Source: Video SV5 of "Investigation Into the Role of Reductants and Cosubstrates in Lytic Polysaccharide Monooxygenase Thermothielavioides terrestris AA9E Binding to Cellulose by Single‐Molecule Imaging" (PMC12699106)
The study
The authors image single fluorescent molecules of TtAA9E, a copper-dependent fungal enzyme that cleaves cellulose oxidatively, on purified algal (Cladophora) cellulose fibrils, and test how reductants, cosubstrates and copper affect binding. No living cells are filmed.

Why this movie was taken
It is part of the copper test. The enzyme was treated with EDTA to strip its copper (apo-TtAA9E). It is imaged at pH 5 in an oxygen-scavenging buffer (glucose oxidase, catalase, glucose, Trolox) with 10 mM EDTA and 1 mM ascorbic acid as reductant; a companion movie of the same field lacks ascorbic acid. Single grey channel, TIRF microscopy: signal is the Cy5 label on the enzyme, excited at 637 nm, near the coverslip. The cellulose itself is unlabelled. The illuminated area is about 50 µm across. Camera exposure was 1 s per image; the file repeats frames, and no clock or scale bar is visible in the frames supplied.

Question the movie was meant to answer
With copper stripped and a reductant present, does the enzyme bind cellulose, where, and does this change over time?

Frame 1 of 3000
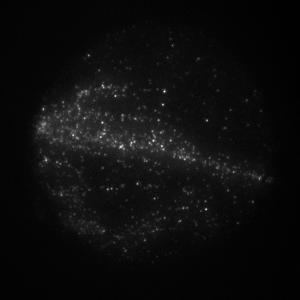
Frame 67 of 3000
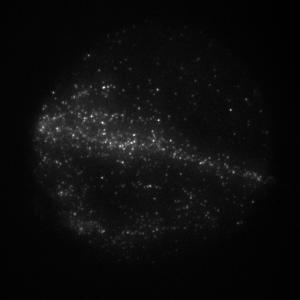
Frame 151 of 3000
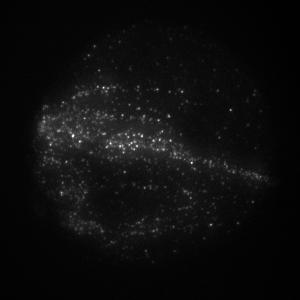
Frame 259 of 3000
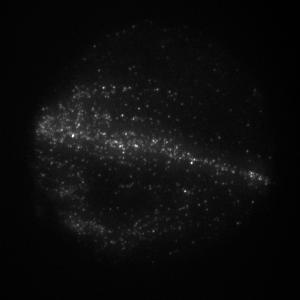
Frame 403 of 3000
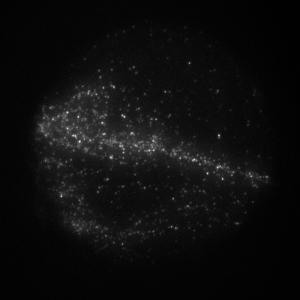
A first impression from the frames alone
A nearly constant total may hide a shift from cellulose to background binding. Seen: open glass above the bundle carries more faint points in the second half (for example 1975, 2567, 2738, 2995) than early on, and some points trace the rim at 2054 and 2269. The summary measured bundle-to-glass density falling from about eightfold to over fourfold and the far side of the lower network losing about a third, yet the total stayed within about 15%. The notes read this as no one-way trend. Inference: cellulose occupancy and glass adsorption may be changing in opposite directions. Causes could be slow wear of the surface blocking, EDTA or ascorbate effects on protein sticking, or slow loss of accessible cellulose sites. This would change how stable binding in this movie is interpreted.

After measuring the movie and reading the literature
Upper glass gains enzyme; no cellulose-to-glass shift shown
The nearly steady total hides a real rise in labelled enzyme spots on the upper part of the cover glass (up in 9 of 9 dark grid cells), but dark areas elsewhere do not gain spots as a group and a matching loss from the cellulose bundle is not demonstrated.

The deciding control, glass without cellulose in this buffer, was not filmed, so the cause remains untested. What can be settled is what changed and where.

The rise on the upper glass is real. Spots go from 27 to 44 per frame and mean intensity from 12.9 to 16.7, mostly late. All 9 of 9 dim upper grid cells gain spots; 7 of 9 gain arrivals. More molecules arrive; they do not stay longer. Contrast and focus are stable. Brighter illumination fails: scaling early spots by 1.6 still gives too few faint spots and too many bright ones.

It is not general to dark areas in this movie. Spots rise in 4 of 10 dim middle cells and 0 of 7 dim lower cells, although diffuse intensity on the right-hand glass does rise, 11.8 to 14.1, and its spots slightly, 6.4 to 8.2. Lower dim areas contain thin fibrils and are imperfect glass.

A matching loss from cellulose is not demonstrated. Bundle intensity does not fall (49.8 to 52.8), and spots rise in 12 of 22 bright middle cells with the sum flat. But erasing tracks on purpose shows that bundle counts hide losses of 15-20%. Against my reading, arrivals fall in 17 of 22 bright middle and 7 of 9 bright lower cells, and the lower-left network thins from 21 to 14 spots. Regression assigns the change to height, not spot density, yet the top is also the emptiest region, so the two are partly confounded.

The companion SV4, same field without ascorbate, shows dim upper cells up in 10 of 12 and bright middle cells up in 16 of 19. So the glass rise needs neither ascorbate nor cellulose loss. Arrivals there rise less on dense areas (-0.19+-0.08), a relative shift toward glass. Spot counts also rise in SV6, SV7 and SV1, where glass was not segmented.

I favour patchy adsorption on imperfectly blocked glass at about 55%, opposite change of cellulose and glass at about 25%. The bundle's pattern also becomes more persistent, but glass shows a weaker form of this, so I claim nothing from it.

The paper shows this experiment as time averages in Figure 3 and discusses build-up on cellulose. The nearest paper, PMC6969433, already found binding to BSA-treated silanized glass, without accumulation. What is left as new is small: a within-recording rise on part of the glass in one field. It is a caution about background, not new enzyme biology.

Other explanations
1. Opposite change of cellulose and glass (the first reader's inference). For: points (b)-(e), lower-left network loss. Against: bundle intensity rises 49.8 to 52.8, spots in bright middle cells are flat (106.2 to 107.4), dim lower cells fall as their cellulose neighbours do, SV4 both rise. Falling arrivals with flat spots can reflect slower exchange or linking errors in crowding. About 25%.

2. Brighter illumination at the top. Test run: multiplying early upper-spot amplitudes by 1.6 predicts t5/t8/t12 counts of 35.4/26.2/18.0 and median amplitude 12.1; observed 39.5/24.6/12.2 and 9.3. Smaller factors miss the t5 count more. Camera-edge light constant within about 2%. Not the main cause; about 5%. A tilt contributing to falls lower down is not excluded: lower-region amplitudes dip, but upper ones do too.

3. An unlit fibril or floating material at the top becoming decorated. Arrival positions repeat (neighbour within 2 px: 0.81 against 0.54 for random, late half), but equally early (0.78 against 0.47), which blinking can also give. About 10%.

4. Focus or display scaling. Spot sigma constant, 0.92-0.95 px upper and 0.90-0.97 lower; percentiles stable. About 3%.

5. EDTA effect on sticking: not tested separately. SV1, without EDTA, also rises overall, but its glass was not segmented.

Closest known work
PMC6969433 (nearest; opened by passages): same laboratory, Cy5, silanized glass, BSA, Cel7A. Same: enzyme binds the background despite BSA. Differs: binding there is brief (<10 s) and said not to accumulate. Left as new: only that upper-glass spots rise within this LPMO recording and in its same-field companion.

PMC9650645 (opened by passages): irreversible adsorption to cover glass changes single-molecule measurements over time; BSA layers non-uniform. Same mechanism as inferred here; unlabelled proteins, no cellulose.

PMC5798298 (opened by passages): apo-LPMO gains no cellulose binding from ascorbate, bulk assay.

PMC10824242 (opened by passages): reports lack of Cel7A on BSA-treated glass; other enzyme and surface.

PMC12699106: source paper, opened.

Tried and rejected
Slower exchange specific to cellulose: correlation at 100 kept frames, first to last third, bundle 0.44 to 0.61 (SV5) and 0.32 to 0.58 (SV4), but upper glass also 0.30 to 0.35 and 0.43 to 0.52, and the lower dark zone 0.41 to 0.48 (SV5) and 0.32 to 0.27 (SV4); far lower network 0.26, 0.48, 0.33 (SV5). Stronger on the bundle, not exclusive, and static haze may contribute. Kept as a lead only.

Bundle spot counting as a test of loss: insensitive. Lower dark zones as clean glass: thin fibrils cross them. Long-track brightness slopes as an illumination test: errors about 6-26% per 100 kept frames. Disc-edge tracking was disturbed by spots. First script failed, rerun. No identical neighbours among decoded every-fifth frames, so the time base was not settled; rates are per kept frame.

